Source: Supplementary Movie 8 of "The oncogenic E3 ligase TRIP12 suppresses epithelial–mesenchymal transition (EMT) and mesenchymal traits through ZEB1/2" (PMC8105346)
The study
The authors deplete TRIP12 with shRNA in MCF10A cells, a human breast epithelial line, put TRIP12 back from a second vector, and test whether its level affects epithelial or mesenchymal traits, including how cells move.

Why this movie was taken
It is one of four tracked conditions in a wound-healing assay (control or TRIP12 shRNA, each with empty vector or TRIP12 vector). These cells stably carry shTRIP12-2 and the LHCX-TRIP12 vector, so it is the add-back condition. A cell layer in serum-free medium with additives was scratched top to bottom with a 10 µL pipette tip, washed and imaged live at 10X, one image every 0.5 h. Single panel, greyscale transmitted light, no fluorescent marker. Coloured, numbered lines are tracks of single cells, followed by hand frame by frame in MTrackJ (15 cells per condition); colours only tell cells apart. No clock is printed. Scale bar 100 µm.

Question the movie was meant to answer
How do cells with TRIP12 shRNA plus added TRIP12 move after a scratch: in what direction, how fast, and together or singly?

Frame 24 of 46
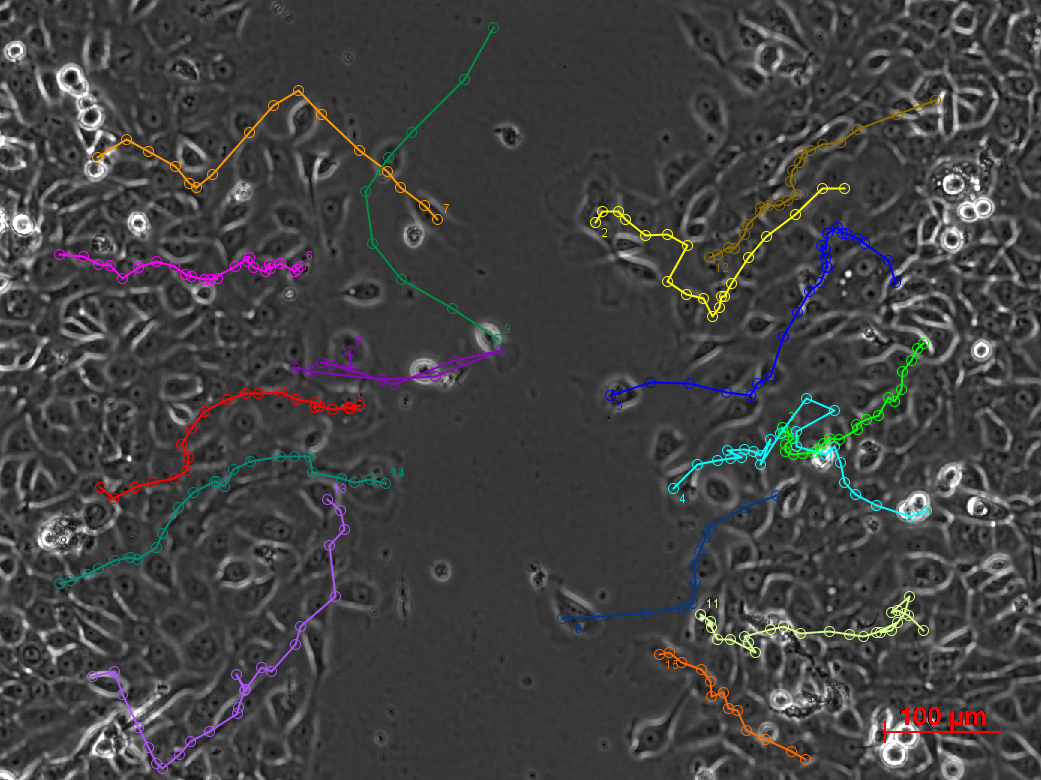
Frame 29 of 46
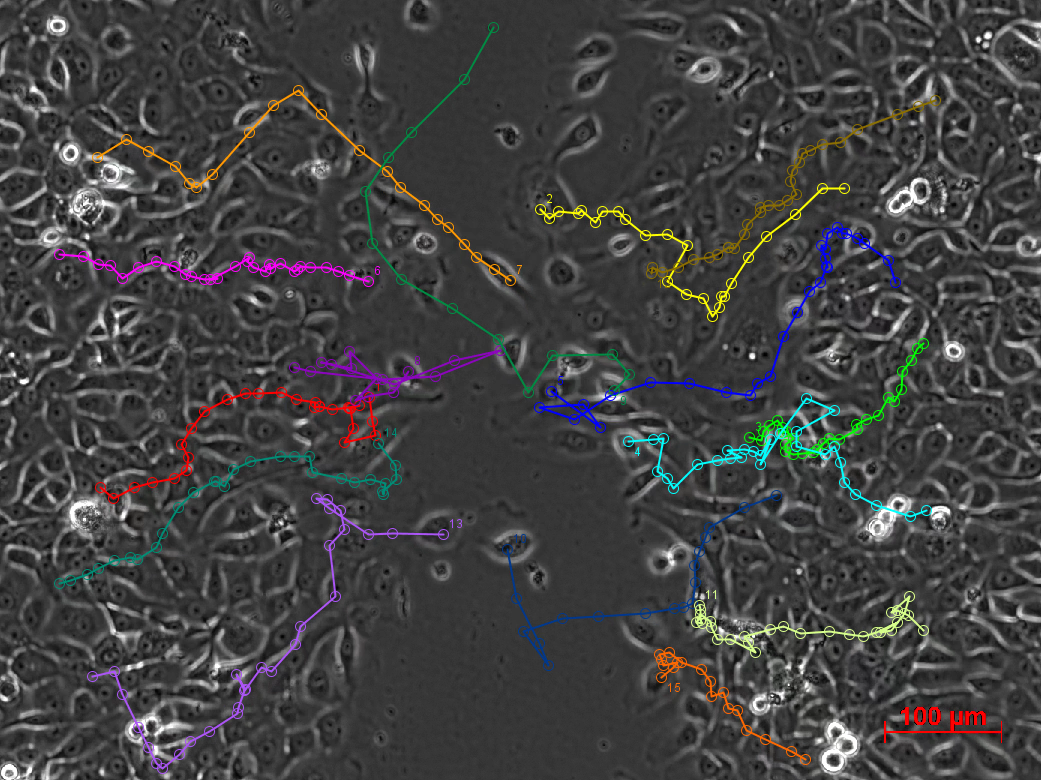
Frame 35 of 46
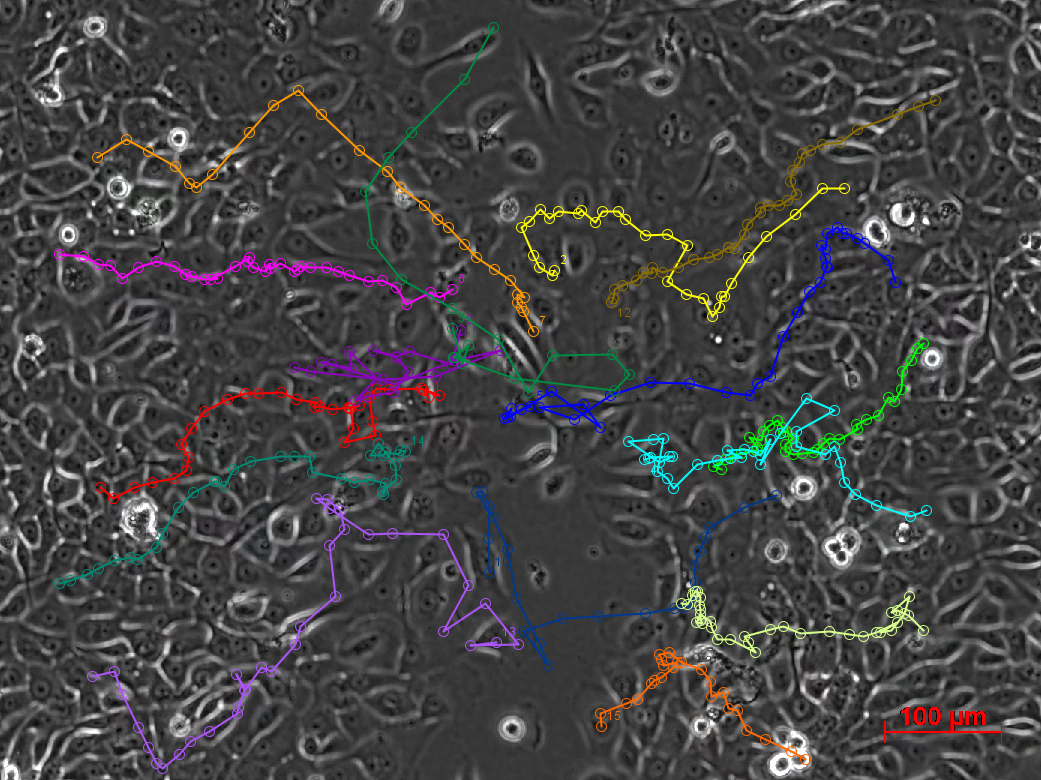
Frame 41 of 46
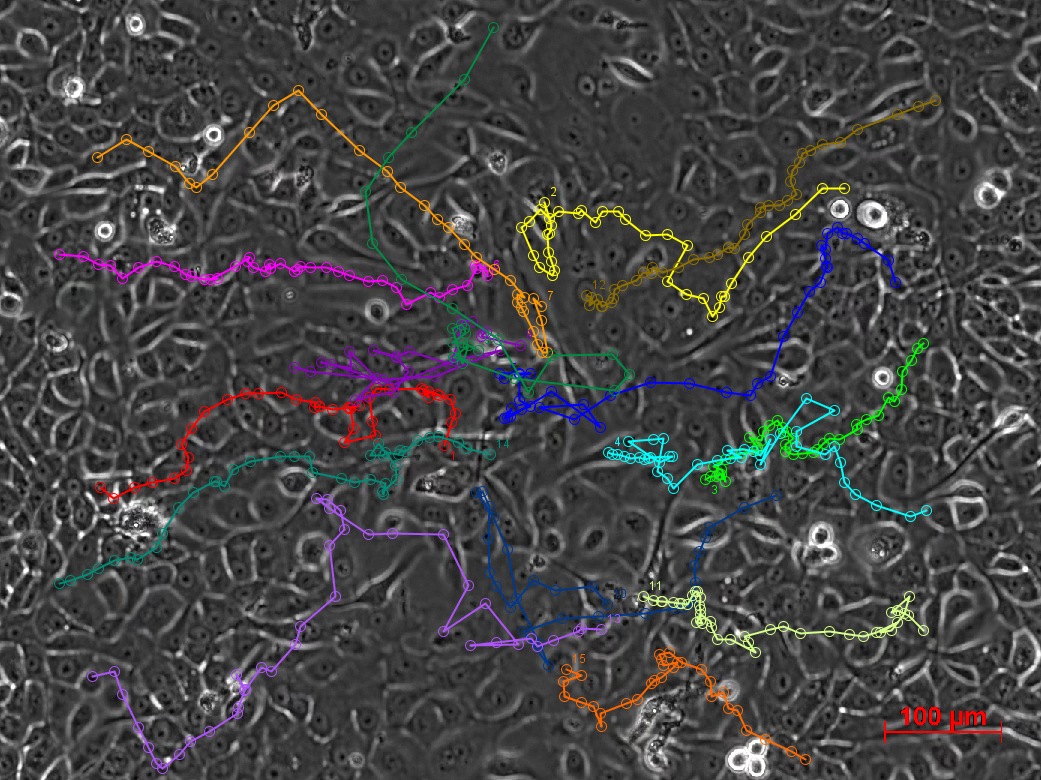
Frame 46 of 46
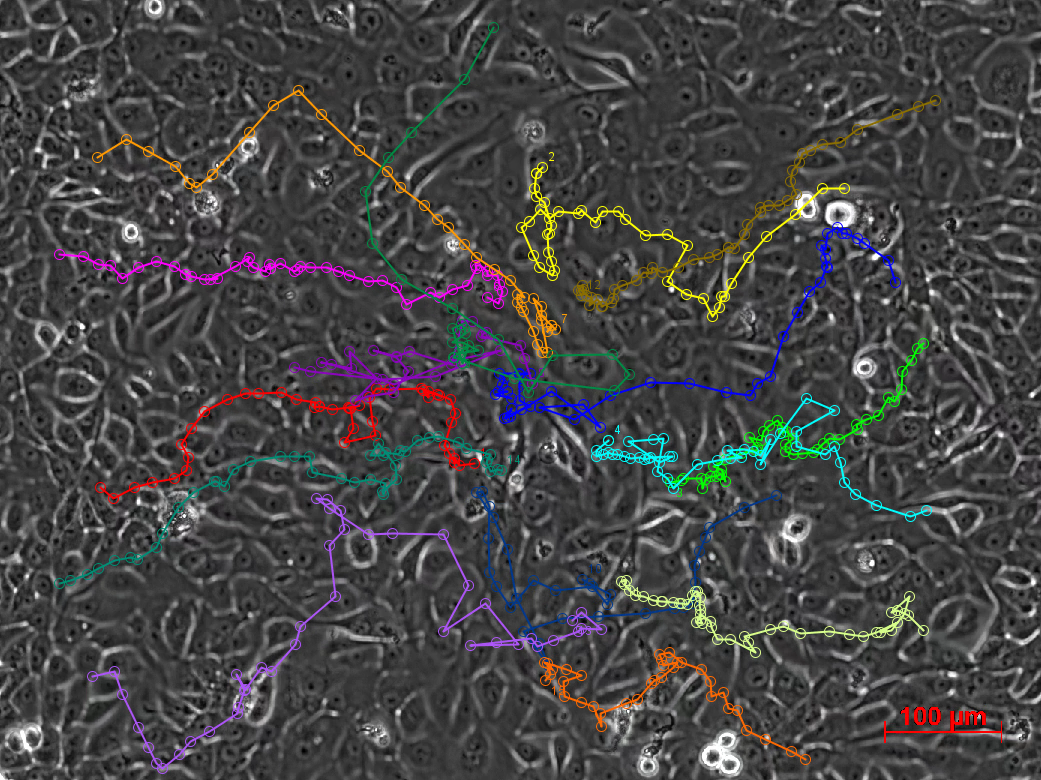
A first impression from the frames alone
The follower sheet keeps flowing inward at about 9 µm/h while several front cells have nearly stopped, so tissue behind the seam may be compressing. Seen: three separate round objects act as unplanned tracers of the sheet interior. Over the last 4.5 h they drift toward the seam almost in step, by roughly 35 to 40 µm each (about 8 to 9 µm/h, estimated by eye from the close-ups). Tracked cells nearer the seam in this sheet (4, 5, 12) mostly shuttle or stall, and the layer behind looks increasingly packed with narrow, bright-bordered, partly aligned cells. Inference: rear rows are still crawling or pushing after the front jams, so repacking may be driven by convergent flow from behind as well as by local division. This qualifies my last note, which judged movement as local mainly from cells near the seam. The hand tracks hardly sample the interior. Caveat: round cells could ride on top of the sheet or crawl, although matching drift of three separate objects argues for a shared flow.

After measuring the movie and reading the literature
Rear cells keep flowing in as wound closes
As the scratch finishes closing, the cell sheet on the right keeps moving toward the seam at about 6 to 9 µm per hour, as sheets also do in all four other fields examined, but no clear squeezing was found in the right-hand tissue more than about 140 µm behind the seam.

When a scratched epithelial layer closes, fronts meet while rows behind may still be travelling. The first reader saw three round objects in the right-hand sheet drift to the seam together late in the add-back movie, and proposed that followers keep flowing while the front stalls, so tissue behind the seam may compress. Cell area, alignment, divisions and traction were not measured, so the cause of the flow stays untested.

The drift is real. In the untracked copy of the same field the four bodies (one pair, one single, one cluster) moved 35-43 µm in 4.5 h; including two others, 6 of 6 right-side objects moved inward, and 6 of 6 on the left moved the opposite way. The sheet flows too: right-side image flow is 6-9 µm/h, and followers 3 and 11 (2 of 2) moved about 43-44 µm. Drift and measurement artefacts are excluded by the opposite flows, a fixed mark and synthetic and mismatch tests. Against a perfect match, all six right-side objects ran slightly faster than their local flow, so a little slip is possible.

The stalled front is overstated: of cells 4, 5 and 12, one (5) had little net motion throughout; cell 4 advanced at about 10 µm/h until frame 43. The gap was still about 6% open at frame 37.

The compression result is mixed. On the right, speed does not rise toward the rear, tissue 100-200 µm back is slightly stretched (+2.2 ± 0.9 %/h), and strips starting about 140 µm or more back keep their width. Nearer the seam, strips narrow to 0.72 and 0.90. On the left, however, the band 100-250 µm back compresses at about 3.5 %/h. Movies 1 and 3 also have bands behind the seam with compression, and Movie 2 shows no consistent pattern. Segment counts rise 20% in the centre and change little over the right columns, although the nearest one goes from 38 to 45. Convergent flow therefore feeds packing near the seam, and reaches somewhat behind it on the left; compression of the wider right-hand follower sheet is not supported.

The flow is a slowing continuation of earlier migration. It appears in 4 of 4 other fields, whatever the TRIP12 status, one field each.

The source paper says cells move together with bulk cells but, in what was read, does not map flow after contact. The nearest paper opened, PMC9276766, maps flow and density in colliding monolayers. What remains new is only the numbers. I judge this ordinary late wound closure: correct observation, partly supported interpretation, low novelty.

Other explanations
1. Compression extends into follower tissue, as the reader suggests. For: left band 100-250 µm in this field at about -3.5 %/h; right strip 0.90; nearest right column 38 to 45; Movie 1 left band -4.7 ± 1.8 (frames 29-36); Movie 3 left band -2.5 ± 1.2 (37-46) and right 100-200 µm -6.2 ± 2.7 (42-46). Against, for the right sheet the finding names: +2.2 ± 0.9 %/h at 100-200 µm, strips 1.06-1.07 beyond. About 20% as a modest effect within about 250 µm.
2. Rear rows actively push a jammed front. For: some drop in speed near the seam. Against: cell 4 was not jammed until frame 43, rear not faster than front. Untestable without traction; growth pressure not excluded. About 10% (may overlap 1).
3. Round cells glide over the sheet. For: 6 of 6 right-side objects slightly faster than local PIV. Against: excess is small and followers 3 and 11 move as far. Some slip possible; as the main cause about 3%.
4. Stage drift or PIV artefact. Rejected. Below 1%.
5. Local division as source of packing. Not tested.

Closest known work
Nearest: PMC9276766 (tessellated tissue sheets by expansion and collision; passages opened). Same: two monolayers meet, PIV and density kymographs, convergent flow at contact, MCF10A homotypic collisions used as reference. Differs: free outer edges, and flow reverses to divergent shortly after collision; here closure is only just finishing and flow decays.
PMC5990758 (collective migration without proliferation; passages opened). Same: cells far from the front migrate; jamming slows migration. Differs: one free front, no seam.
PMC13404738 (preprint; passages opened). Same: inward flow of rear rows, late contraction at the front. Differs: MEC1 cells, circular gap, traction evidence of pushing.
PMC7996888 (wound-healing pseudo-particle tracking; search result only).
Left as new: only the numbers for this cell line and movie set.

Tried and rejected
Whole-frame phase correlation was useless for drift (mixed two-sided flow). Two of three debris marks were overrun late. Colour extraction of track ends failed for overlapping or dim colours; only cells 3, 4, 5, 11, 12 are quoted, with the shown frames checked by eye. Some strain bands returned no value. Seam position differs by method (471-485 µm). Movie 2 shows no clear seam compression in frames 29-36 (-1.4 ± 4.6, -2.8 ± 6.7) and only one side in 37-46 (-9.9 ± 4.0; other side +1.9 ± 3.6). Watershed counts are rough and over-segment open areas. Movie 9 had not closed. My earlier wording that tissue behind the seam is not compressed at all was too wide and is withdrawn: it holds only for the right sheet beyond about 140 µm.

